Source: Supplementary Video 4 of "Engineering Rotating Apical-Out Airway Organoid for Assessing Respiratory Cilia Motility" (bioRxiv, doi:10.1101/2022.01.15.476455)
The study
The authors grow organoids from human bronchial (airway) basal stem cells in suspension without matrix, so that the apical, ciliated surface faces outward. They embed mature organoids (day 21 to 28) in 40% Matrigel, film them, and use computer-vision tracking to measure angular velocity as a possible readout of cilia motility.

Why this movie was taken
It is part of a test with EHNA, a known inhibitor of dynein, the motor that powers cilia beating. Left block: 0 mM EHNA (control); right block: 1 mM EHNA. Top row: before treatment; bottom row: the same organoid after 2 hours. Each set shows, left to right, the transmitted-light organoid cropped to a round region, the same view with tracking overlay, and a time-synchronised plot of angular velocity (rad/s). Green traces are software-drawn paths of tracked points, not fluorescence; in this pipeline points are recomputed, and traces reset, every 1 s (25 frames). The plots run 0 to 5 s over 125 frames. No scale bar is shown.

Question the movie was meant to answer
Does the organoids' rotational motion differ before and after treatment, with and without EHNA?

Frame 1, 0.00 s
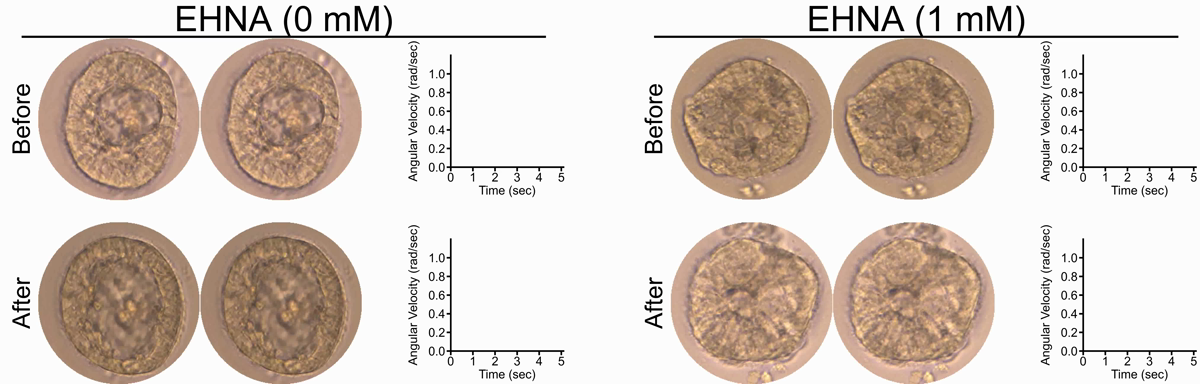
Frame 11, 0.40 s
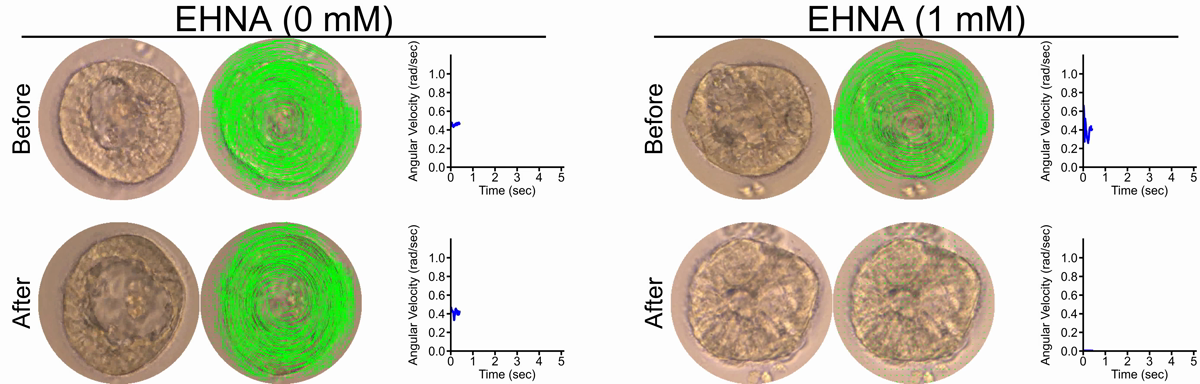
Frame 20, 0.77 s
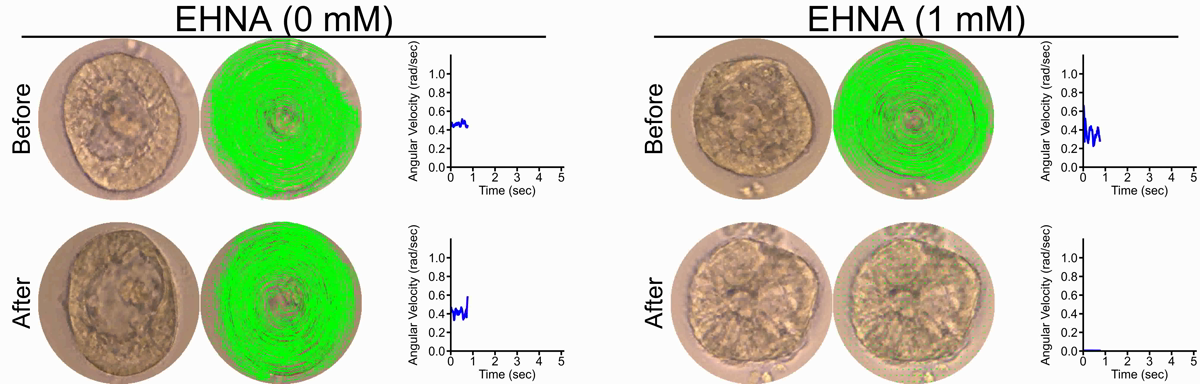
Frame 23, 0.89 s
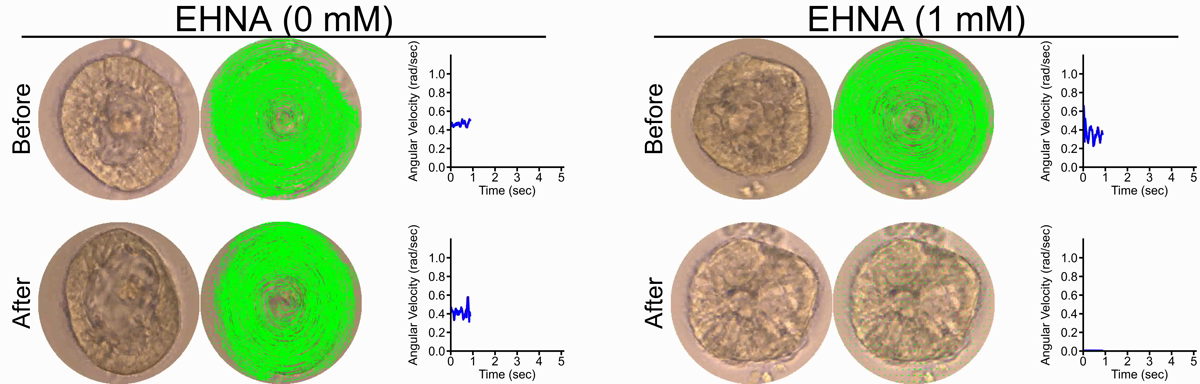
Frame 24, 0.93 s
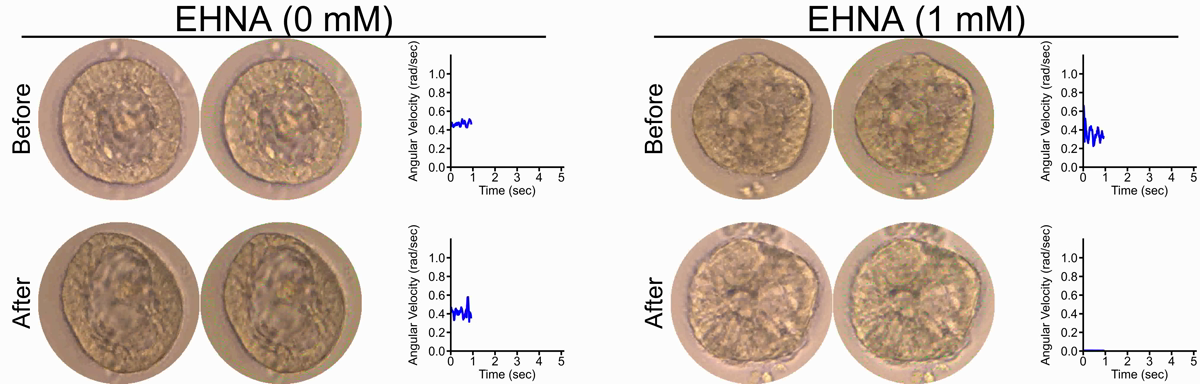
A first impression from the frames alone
Particles circle with the control organoids, although self-spinning by cilia should leave little or no net co-rotating flow. Seen: particles beside both controls drift counterclockwise, the same way as the tissue but much more slowly (about 25 to 30 degrees between frames 93 and 105, while the first control turned about 115 degrees). Debris beside the pre-drug EHNA-group organoid stays put while that tissue turns. Known physics: cilia push the surroundings one way and the body the other, so body plus cilia exert no net torque on the outside. A uniformly ciliated spinner should leave outside fluid nearly still or moving backward near active cilia. My notes called the particles 'carried along', but a co-rotating shell rubbing on fixed gel would pass a net torque that must be balanced elsewhere. Inference: bald or weakly ciliated zones may drag fluid forward at the viewed latitude while active zones push it backward out of view. Alternatively, the particles may be tethered in a mucus coat. This would map uneven ciliation without resolving cilia.

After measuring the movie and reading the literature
Some debris slowly follows spinning airway organoids
In three of six recordings of gel-embedded, spinning airway organoids (two of five organoids), loose specks creep round the same way at about a fifth of the organoid's speed, but other specks stay fixed or only rock, and the cause could not be determined from the movies.

What moves the specks could not be established. The one test of cause that could be run was null, and wall position, flow at other depths and a cilia map are missing from these movies.

The organoids spin in soft gel because their cilia face outward. The first reader saw specks beside both controls moving with the tissue and inferred patchy cilia or mucus, because a self-propelled spinner should not drag its surroundings.

The drift is real. All 9 of 9 tracked stretches beside the controls go the tissue's way; the five better ones run at 0.16-0.22 of its angular speed, and template tracking gave 0.14-0.26. The motion is visible in raw panels. The two controls are one organoid. The healthy organoid in Video 5 repeats it, making 3 of 6 rotating recordings and 2 of 5 organoids.

The contrast with the pre-drug EHNA-group organoid fails. Fixed debris occurs in 3 of 3 rotating recordings here (correlations 0.97-0.99), and that organoid shows no loose tracer. Fixed specks also exclude stage drift or a general current.

Video 2 is a contrary case. A pale arc suggests a cavity wall, with a loose clump inside. The clump does not circulate: it rocks every 26.3 frames while the lobe passes every 27.3, moving 193 degrees with the tissue and 215 against. This is one clump, and the outline there leaks around it.

The torque rule holds for a round, evenly ciliated body, as in the Volvox model. The first control is 133 by 111 px. A thin-gap calculation shows that a lobed body with ideal uniform cilia still carries fluid forward, so forward drift alone does not prove bald zones. But shape alone falls short: particles reach about 78 px, and walls at 78-86 px give only 0.14-0.07, below most tracks. Speed did not follow local radius (rho -0.11, n 121), and the clump reverses about a quarter-cycle from where the model expects fastest backward motion. A mixture of shape and surface drag is my best guess (0.45), with uneven cilia as the main cause at 0.2. The paper's 76% ciliation permits bare areas; absence of MUC5AC-positive cells argues against mucus.

Figures 3, 4 and S4 and keyword searches of the PDF show nothing on outside particles. Figures 1, 2, 5 and S1-S3 are unopened. What remains new is a modest one: slow co-drift beside two organoids. Beads at several depths around round and lobed organoids, then cilia staining, would separate the causes.

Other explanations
1. Uneven ciliation as the main cause (reader): 0.2. For: 76 +/- 12% ciliation at day 21; shape alone under-predicts the drift; any net forward drag must be balanced elsewhere. Against: no cilia resolved, no backward flow at another latitude seen, and shape contributes with the same sign. Not tested.
2. Mucus tether or loose adhesion: 0.1. For: spurts and pauses. Against: particles slip past about 80% of the tissue motion; no MUC5AC-positive cells in standard medium, though other mucins are not excluded.
3. Rolling or direct contact between particle, body and gel: 0.08. Not testable here.
4. Outside flow, stage drift, overlay or compression artefact: 0.02. Against: fixed debris in the same view; motion visible in raw panels.

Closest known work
Nearest opened: PMC5070036 (Squirmers with swirl; passages), a spinning, torque-free Volvox model. Same: zero-torque rule. Differs: sphere in open fluid, no gel wall or lobes.
PMC12467051 (AggreBots; passages): hydrogel rotation cited; geometry and inactive-cilia placement change locomotion. Differs: swimming on a flat surface, no tracer flow in passages read.
PMC10811512 (Anthrobots; passages): cilia pattern and shape against movement class. Differs: free bots.
PMC8860840 (encapsulated squirmer), PMC7616087 (mosaic cilia): abstracts in search only.
Left as new: the measured slow co-drift, in two organoids, of debris beside gel-embedded ciliated organoids, not met in eight searches, a limited search.

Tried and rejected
- Speed vs local radius: null, no positive control; the a check version used a faulty path search and is discarded.
- Boundary masks failed for the second control and EHNA-group organoid, so shape is measured in 1 of 3 rotating recordings of this movie.
- Video 2 rotation by image correlation failed (87% of steps below 0.3).
- Static boxes for controls in a check included blank background; replaced by a check.
- Group contrast rejected: fixed debris in 3 of 3.
- My earlier claim that shape explains the measured drift is withdrawn: plausible walls give too little.

